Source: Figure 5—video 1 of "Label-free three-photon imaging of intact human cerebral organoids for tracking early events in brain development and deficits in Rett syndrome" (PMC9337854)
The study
The authors built a three-photon microscope to image whole, uncleared cerebral organoids grown from iPSCs of Rett syndrome patients. They compare MECP2-mutant organoids (RTT-MT) with isogenic controls expressing wild-type MECP2 (RTT-WT).

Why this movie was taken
It is the control (RTT-WT) example of live tracking, in an organoid about 5 weeks old kept at 37 °C in a microincubator. No dye or label is used: the signal, shown in red, is third harmonic generation (THG, 1300 nm excitation), which arises at membranes and interfaces and is bright in some cell bodies, which the authors take as neurons. Single panel of the ventricular zone, with the ventricular cavity at top and the cortical plate side at bottom. Thin coloured lines are software (Imaris) tracks, one per tracked cell; line colour gives instantaneous speed (bar at bottom right, 2.712 to 12.640, µm/h according to the caption). About 12 h in total; live volumes were taken every 20 min. The printed clock is hard to read. Scale bar 50 µm; the Y axis is in µm. Patient line and depth are not stated for this file.

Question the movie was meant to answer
How do individual bright cells behave over time in the ventricular zone of a control organoid, in direction, path shape and speed?

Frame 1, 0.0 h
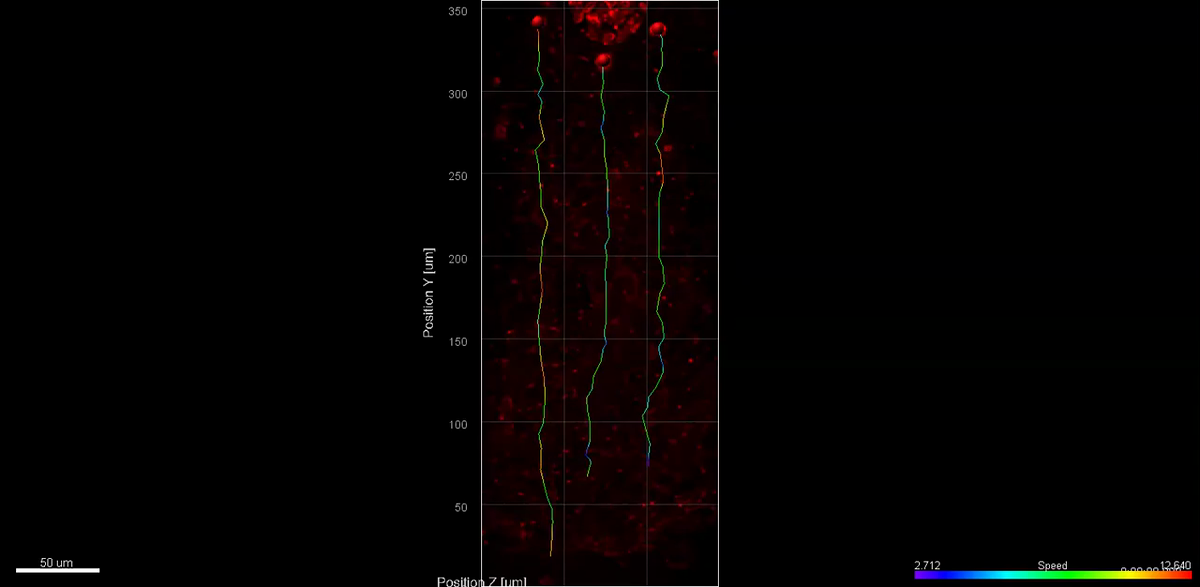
This control organoid is building cortex-like tissue around a ventricle-like cavity. In developing cortex, radial glia line such a cavity, divide at its surface and extend fibres outward. Newborn neurons typically climb these fibres by extending a leading process, then pulling the nucleus forward with microtubule motors and actomyosin, so they advance in bursts. The experiment asks how directly and steadily cells make that journey with wild-type MECP2, a chromatin regulator of neuronal maturation, as the baseline for the mutant.

At the start, three tracked cells sit at the ventricular end beside a dense cluster of bright material at the cavity. The smooth ball on each, about 7 µm wide, is a software marker rather than anatomy, but extra THG signal shows around at least the middle and right ones. The tissue between them and the cortical plate side is dim and speckled. The glial fibres are not resolved and no leading process is visible, so the cells' neuronal identity and use of a scaffold are inferred.

No movement has been seen yet, but the complete tracks are already drawn, running roughly parallel for about 250–320 µm with small sideways bends and changing speed. That is probably too far for nuclei shuttling within the progenitor layer, and favours radial migration. Covering it in 12 h needs about 20–27 µm/h, above the stated speed scale, which may really be per 20-min interval.

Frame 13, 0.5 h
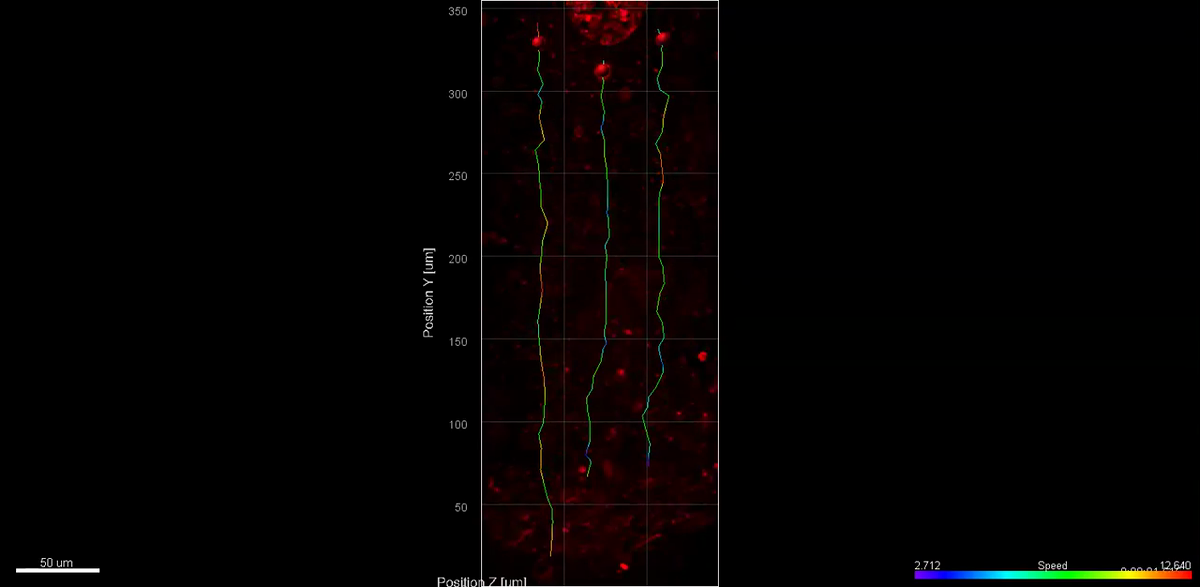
The three cells have started to leave the ventricular end, all heading toward the cortical plate side. They advance in a single step between image volumes, the leftmost by about 11–12 µm and the other two by about 5–6 µm, while the cluster at the cavity stays in place. Unequal steps beside a stationary cluster argue against simple drift of the tissue along this axis. If one step is 20 min, these distances equal roughly 15–35 µm/h, which supports reading the speed scale as µm per interval.

The shared direction fits guidance by parallel radial glial fibres, and the different step lengths suggest that each cell drives its own nucleus forward, though one step cannot show the pause-and-burst cycle of nucleokinesis.

The surrounding THG speckle is replaced almost completely in the same step, and other bright bodies appear nearer the cortical plate side. So abrupt a change probably reflects a shift in imaged depth rather than cells arriving, which also weakens confidence in each cell's identity between volumes.

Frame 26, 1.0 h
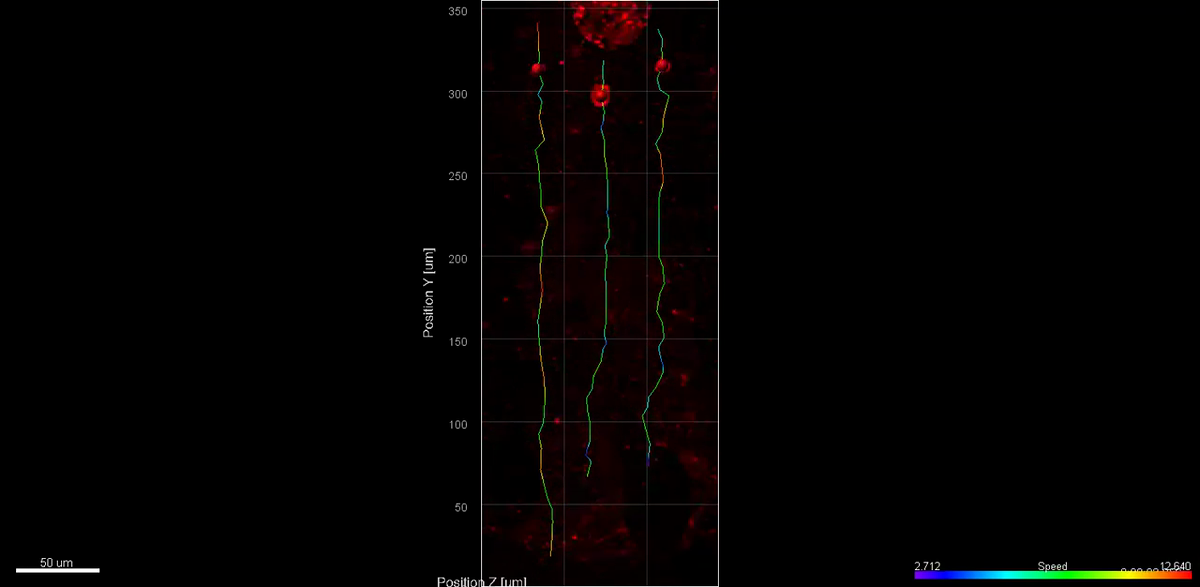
All three cells keep travelling from the ventricular end toward the cortical plate side, with no reversal, but their speeds change independently. The leftmost slows from about 10 to 7 µm per step, the rightmost speeds up from about 6 to 12 µm, and the middle one holds near 8 µm. Each nets about 15–18 µm while the cluster at the cavity stays put, so tissue drift still explains this poorly.

Uneven advance without a full stop would fit nuclei being pulled forward in bouts under each cell's own cytoskeletal control, but 20-min sampling would blur the pauses, and nuclei moving within progenitors are not yet excluded. Step sizes again match the speed scale read as µm per interval.

A ring of THG about 10–13 µm across now surrounds the middle cell's marker. THG arises at interfaces, so the ring is probably the cell's own outline cut through a different plane, rather than swelling or division; the dark gap inside it is only the space around the smaller marker. The ring travels with the track, which supports a real bright cell there. The background speckle is again largely replaced between volumes, so the cells' identities still depend on the tracking.

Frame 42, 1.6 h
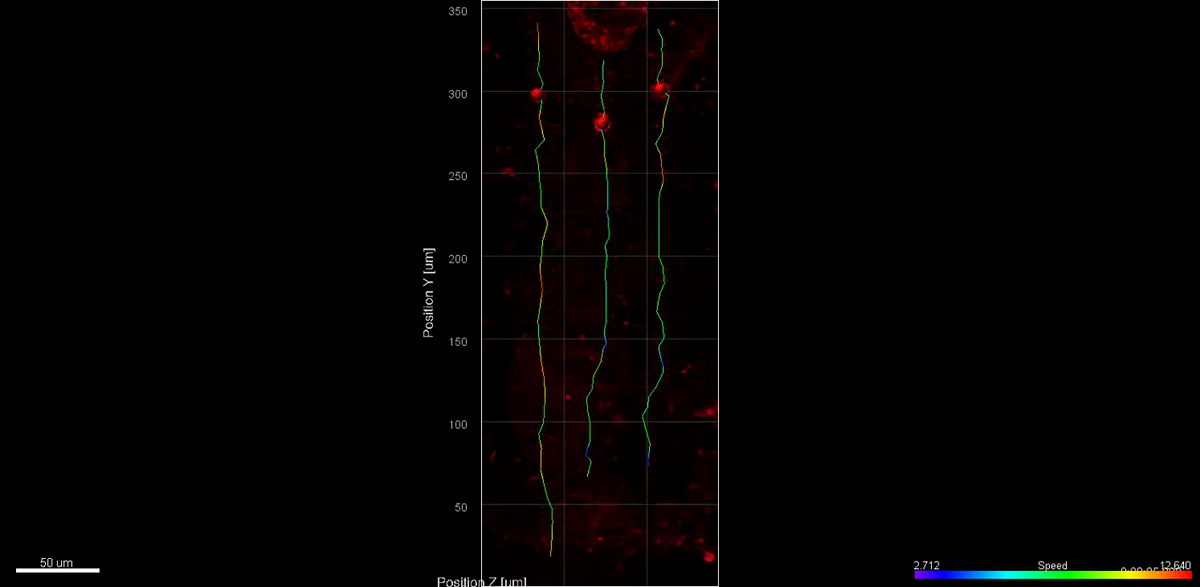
All three cells keep moving toward the cortical plate side at similar average rates, each gaining about 14–17 µm over two steps. The left and middle cells advance about 10 µm and then about 7 µm, while the right one holds near 7–8 µm. The cluster at the cavity stays in place. This sustained one-way travel still fits radial migration along a scaffold, although no fibre is resolved. The left cell swerves about 3 µm sideways and back without losing direction, perhaps steering around neighbours or following a bent fibre, though 20-min sampling cannot tell these from tracking error.

Signal within the cluster thins to a patchy rim. The THG ring around the middle cell persists through both volumes but becomes uneven, and ragged signal also flanks the right marker, so these two tracks follow real bright bodies. The changes in the ring come more likely from changing section or brightness than from remodelling of the cell.

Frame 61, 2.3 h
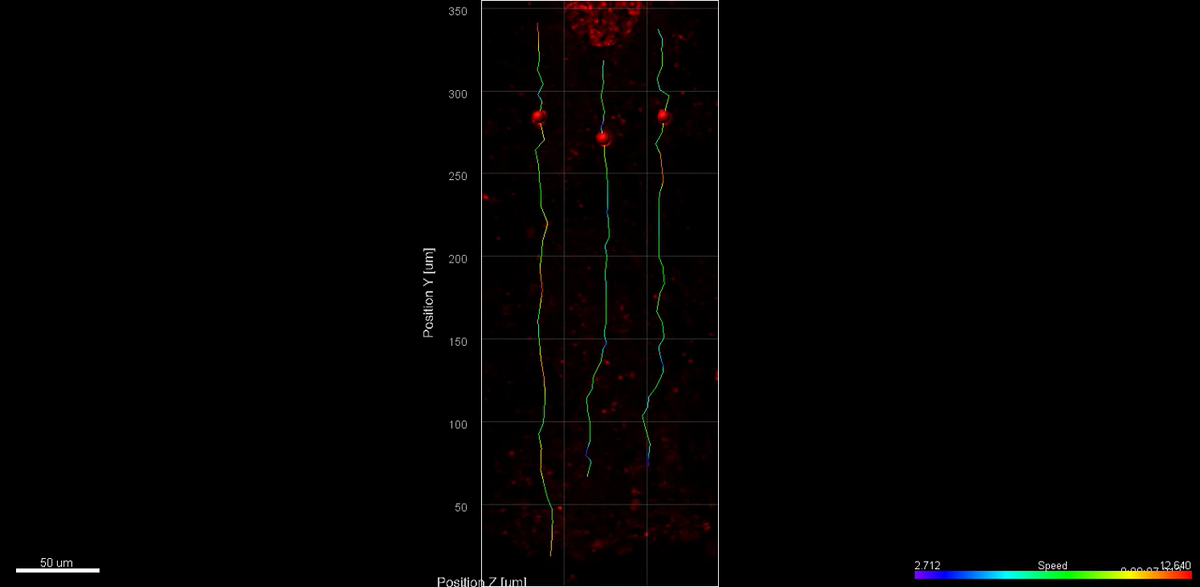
All three cells slow and then speed up as they continue toward the cortical plate side. They first advance only about 2–5 µm along this axis, then about 7–13 µm, for net gains of roughly 14 µm (left), 10 µm (middle) and 17 µm (right). The middle cell's near-pause superficially recalls the hesitation and forward jump of nucleokinesis. However, cultured embryonic cortical neurons take roughly eight nuclear steps an hour on average (PMC2440755), so one 20-min interval would blend two or three of them; a pause this long is more likely a slow spell than one nuclear cycle. No leading process or nucleus is resolved.

The right cell's slow phase is partly a detour: it moves about 6 µm sideways, then turns back and makes the longest step. It may be steering around a neighbour or following a bent fibre, but tracking error is possible.

My earlier picture of independently changing speeds needs softening, since all three change pace together here. A shared cue, a small tissue shift or uneven sampling could contribute, although the cluster's edge barely moves and the step sizes still differ. The cluster fills in again from its patchy rim, most likely because the imaged section shifted rather than because cells gathered.

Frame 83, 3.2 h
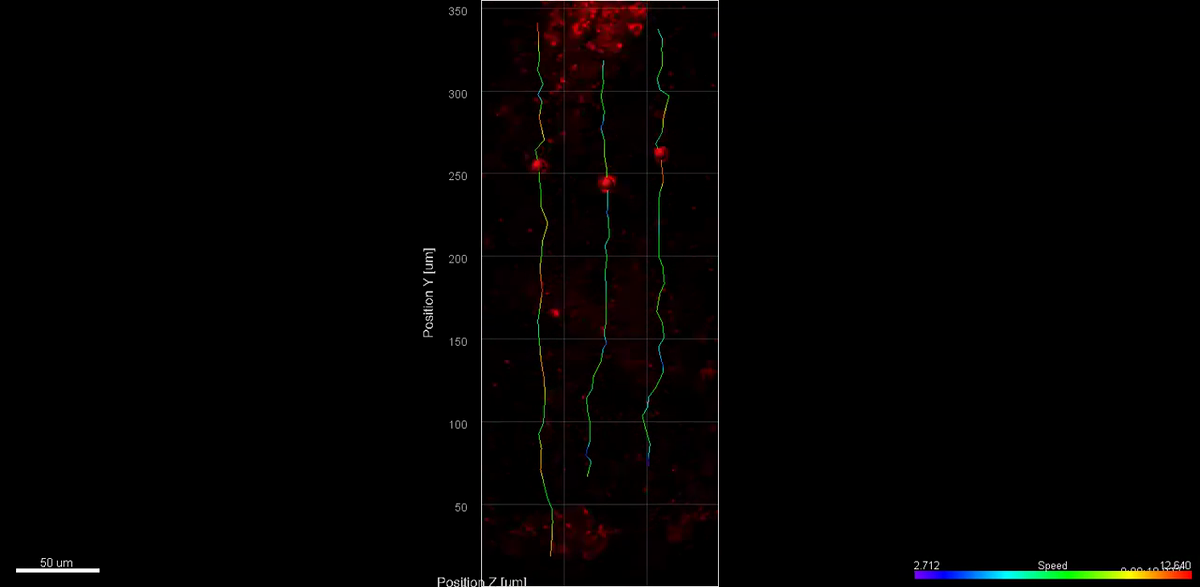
All three cells keep migrating away from the cavity with no stop or reversal, advancing about 29 µm (left), 28 µm (middle) and 23 µm (right) over three image steps. The middle cell moves steadily at 9–10 µm per step, while the left goes from about 13 to 6–7 and then 9–10 µm, and the right slows from about 10 to 6–7 µm. Their paces diverge again, so the shared slow-then-fast change looks less like a common cue. The middle cell's near-pause does not recur, leaving saltatory nucleokinesis possible but unresolved at 20-min sampling.

The two outer cells swerve about 4–6 µm toward the same side in one step, then partly return, but the middle cell does not follow. This argues against rigid tissue drift and fits cells threading a crowded path, although local deformation or tracking error remains possible.

The left and middle bodies now look ragged, suggesting that real THG signal accompanies the markers. Bright material spreads around the cluster as signal gathers at the cortical plate side, more likely a change of section than cells dispersing.

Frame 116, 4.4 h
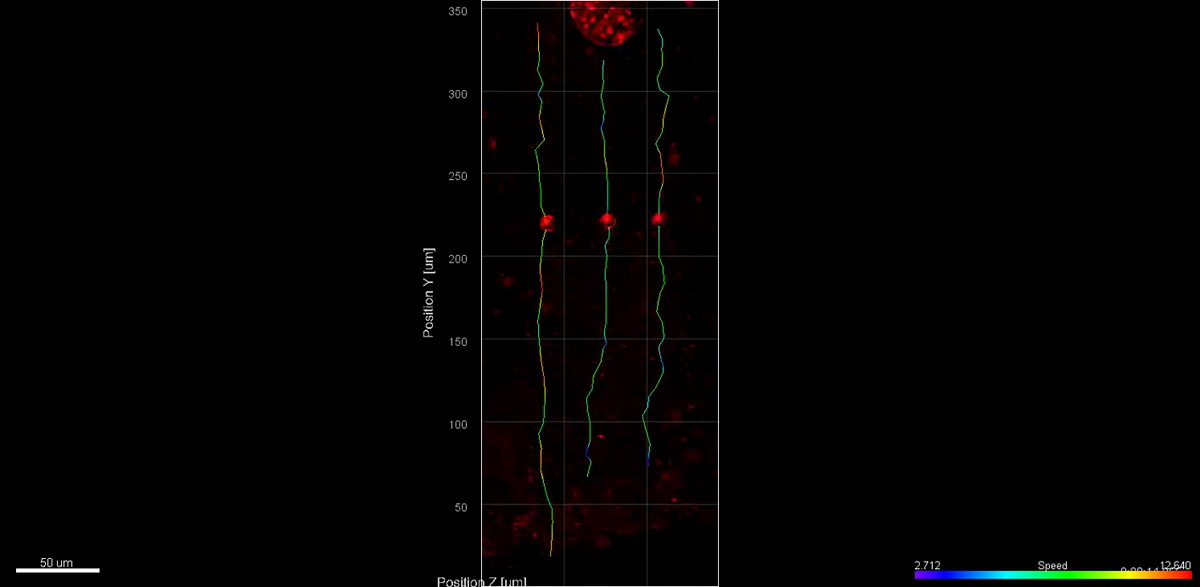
The three cells keep migrating toward the cortical plate side, and each sets its own pace. Over four image steps the left cell advances steadily at 8–9 µm per step, about 34 µm in all. The right jumps about 16 µm, then settles near 8 µm, gaining roughly 40 µm. The middle takes steps of only about 4–8 µm, gaining about 22 µm. Once 11–19 µm ahead, it is now level with the others, which whole-tissue drift cannot explain.

The right cell's burst is a single fast interval between ordinary ones, as if it briefly met an easier path or recovered lost ground, though a tracking error could look the same and no nucleus or leading process is seen. The jump exceeds the top of the speed scale, but the track colours match the mean of each pair of neighbouring steps, about 12 µm here. The scale therefore still reads as µm per 20-min interval, lightly smoothed, or roughly 8–38 µm/h. The left cell's last step veers about 5 µm sideways, perhaps around a neighbour.

The cluster at the cavity resolves into a sharply bounded, dotted round body, probably a different section through the cavity and its contents rather than cells gathering.

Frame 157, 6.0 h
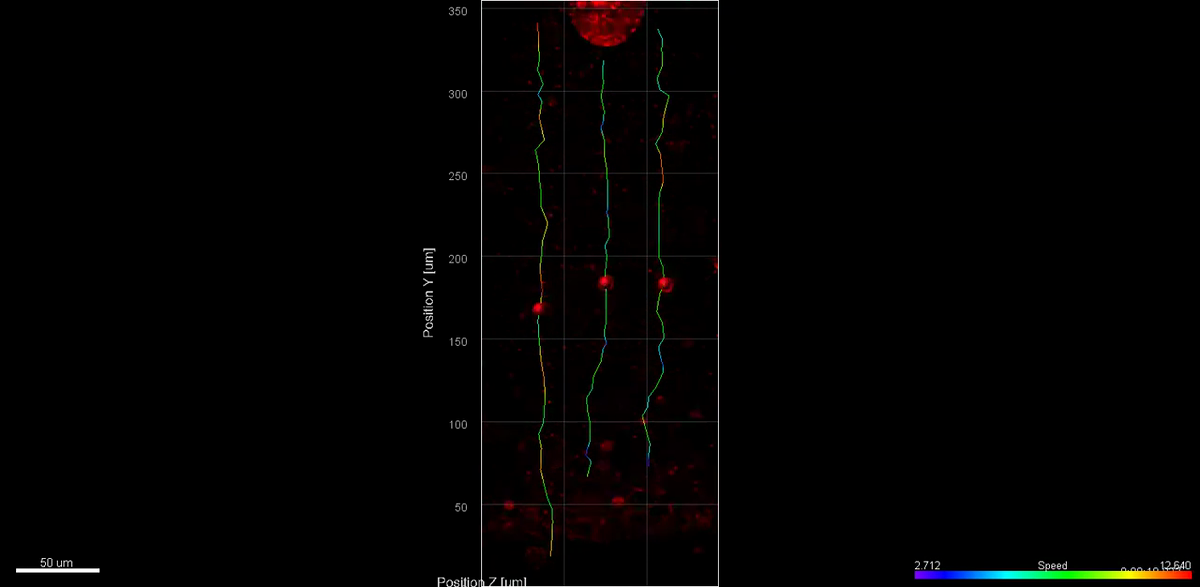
The left cell now pulls ahead, migrating about 53 µm toward the cortical plate side while the middle and right cells gain about 38–40 µm. Its pace dips to about 7 µm per image step, then climbs to about 12–13 µm, while the others stay mostly at 4–10 µm. All share a direction, yet each keeps its own speed, as expected if each cell powers its own nuclear movement along a shared scaffold. The left cell also returns from its sideways swerve, whereas the right one veers about 4 µm the opposite way only at the end, probably along locally bent paths.

Each cell has now covered roughly 130–170 µm without reversing, which makes nuclear shuttling within progenitors less likely and fits radial migration. Reported speeds bracket these cells: control neurons averaged about 5–7 µm/h over a day in cortical slices (PMC3904877), and embryonic cortical neurons about 50 µm/h on fibres in culture (PMC2440755). Speed alone therefore does not identify the mode of movement.

The body at the cavity loses its dots and dims, then brightens, but its lower edge barely moves, suggesting a changed section.

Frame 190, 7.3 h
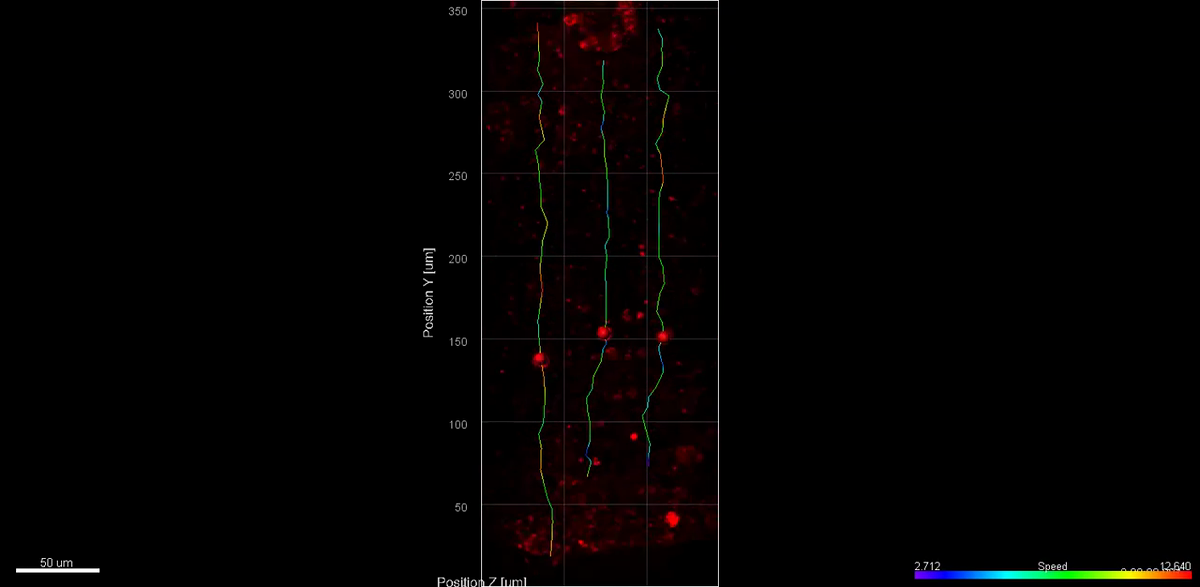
The three cells keep migrating toward the cortical plate side, now at nearly the same average rate: each gains about 30 µm, so the left cell keeps its lead without extending it. The middle cell holds a steady 7–9 µm per image step. The right lurches about 11 µm between slower steps, and the left ends with about 10–11 µm after three of 7–8 µm. Equal net gains alone could come from tissue shift, but the lurches fall in different steps and the cavity body's lower edge shifts only a few µm, so self-propelled migration still fits better.

The right cell swings about 4–5 µm toward the middle cell and back while advancing, probably along a locally bent fibre or around a neighbour.

At the end, the cavity body breaks into clumps as speckle brightens throughout and an untracked bright body appears near the cortical plate side. Such simultaneous change suggests a new section or brighter signal, rather than cell dispersal or arrival.

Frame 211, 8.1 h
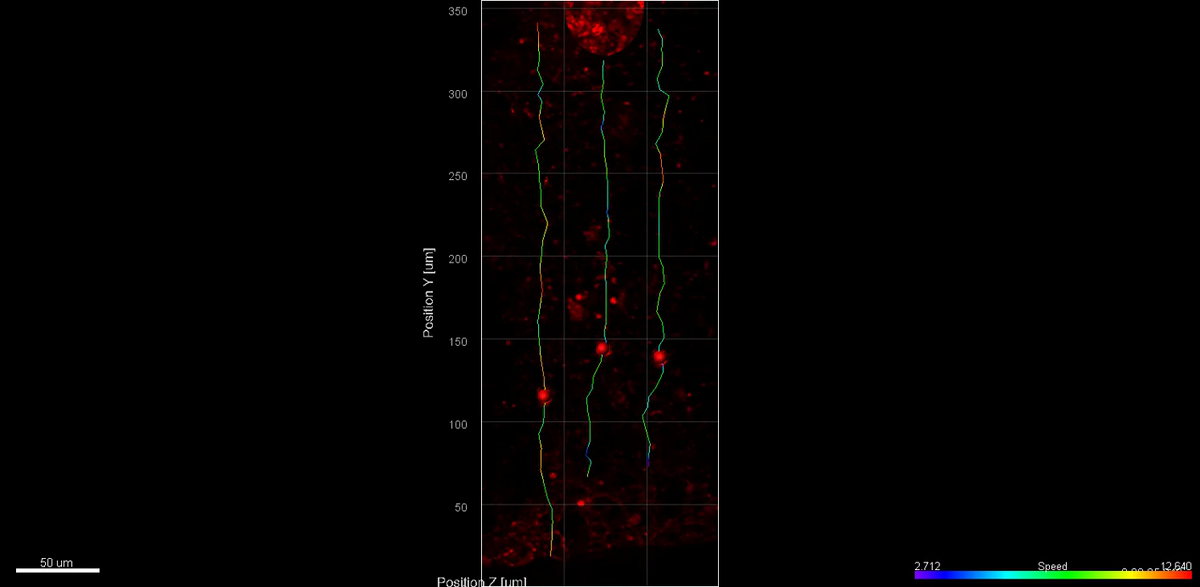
The left cell breaks away again, migrating about 22 µm toward the cortical plate side while the middle and right cells slow to gains of roughly 10 and 12 µm. The left takes steps of about 12 and 10 µm, the right about 6 and 6, and the middle about 6 and then 3–4. The left cell's lead therefore nearly doubles to about 25 µm, so the earlier equal gains now look coincidental rather than signs of a shared push or tissue shift.

The middle cell's slowing is its second near-pause, which keeps saltatory nucleokinesis plausible. It could also be meeting crowding or weaker grip on its scaffold, but neither nucleus nor fibre is resolved. The standstill at the start of the interval is a repeated volume, since every speckle holds still too.

The untracked bright body near the cortical plate side vanishes in one step as the cavity body regains its round, dotted form. Both changes fit a shifted section better than cell death or cells gathering.

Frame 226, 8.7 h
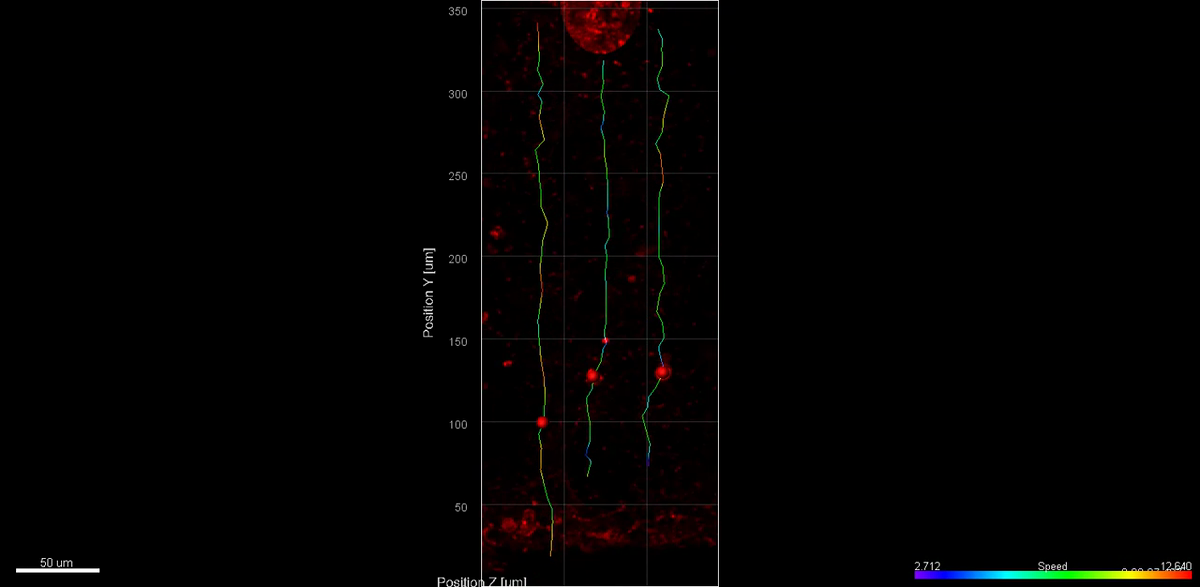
The middle cell recovers from its near-pause and migrates about 17 µm toward the cortical plate side in two fairly even steps of about 7–9 µm, drawing level with or just passing the right cell, which manages only about 5 µm per step. This second recovery could be renewed pulling on the nucleus or a path easing after crowding; 20-min sampling spans too many possible nuclear steps to choose. The middle cell also slants about 6 µm toward the left cell as it advances, probably along a bent fibre, while the right drifts slightly the other way, which rigid tissue drift would not produce.

The left cell slows from about 9–10 to 6–7 µm per step. Its lead over the recovering middle cell stays near 28 µm, but it keeps drawing away from the slow right cell, from about 23 to about 30 µm ahead, so the three are still pacing themselves separately.

Signal condenses into a band at the cortical plate side while speckle elsewhere is replaced, more likely a new section than cells settling there. A bright spot now lies about 20 µm behind the middle cell, with no visible link to suggest a trailing process.

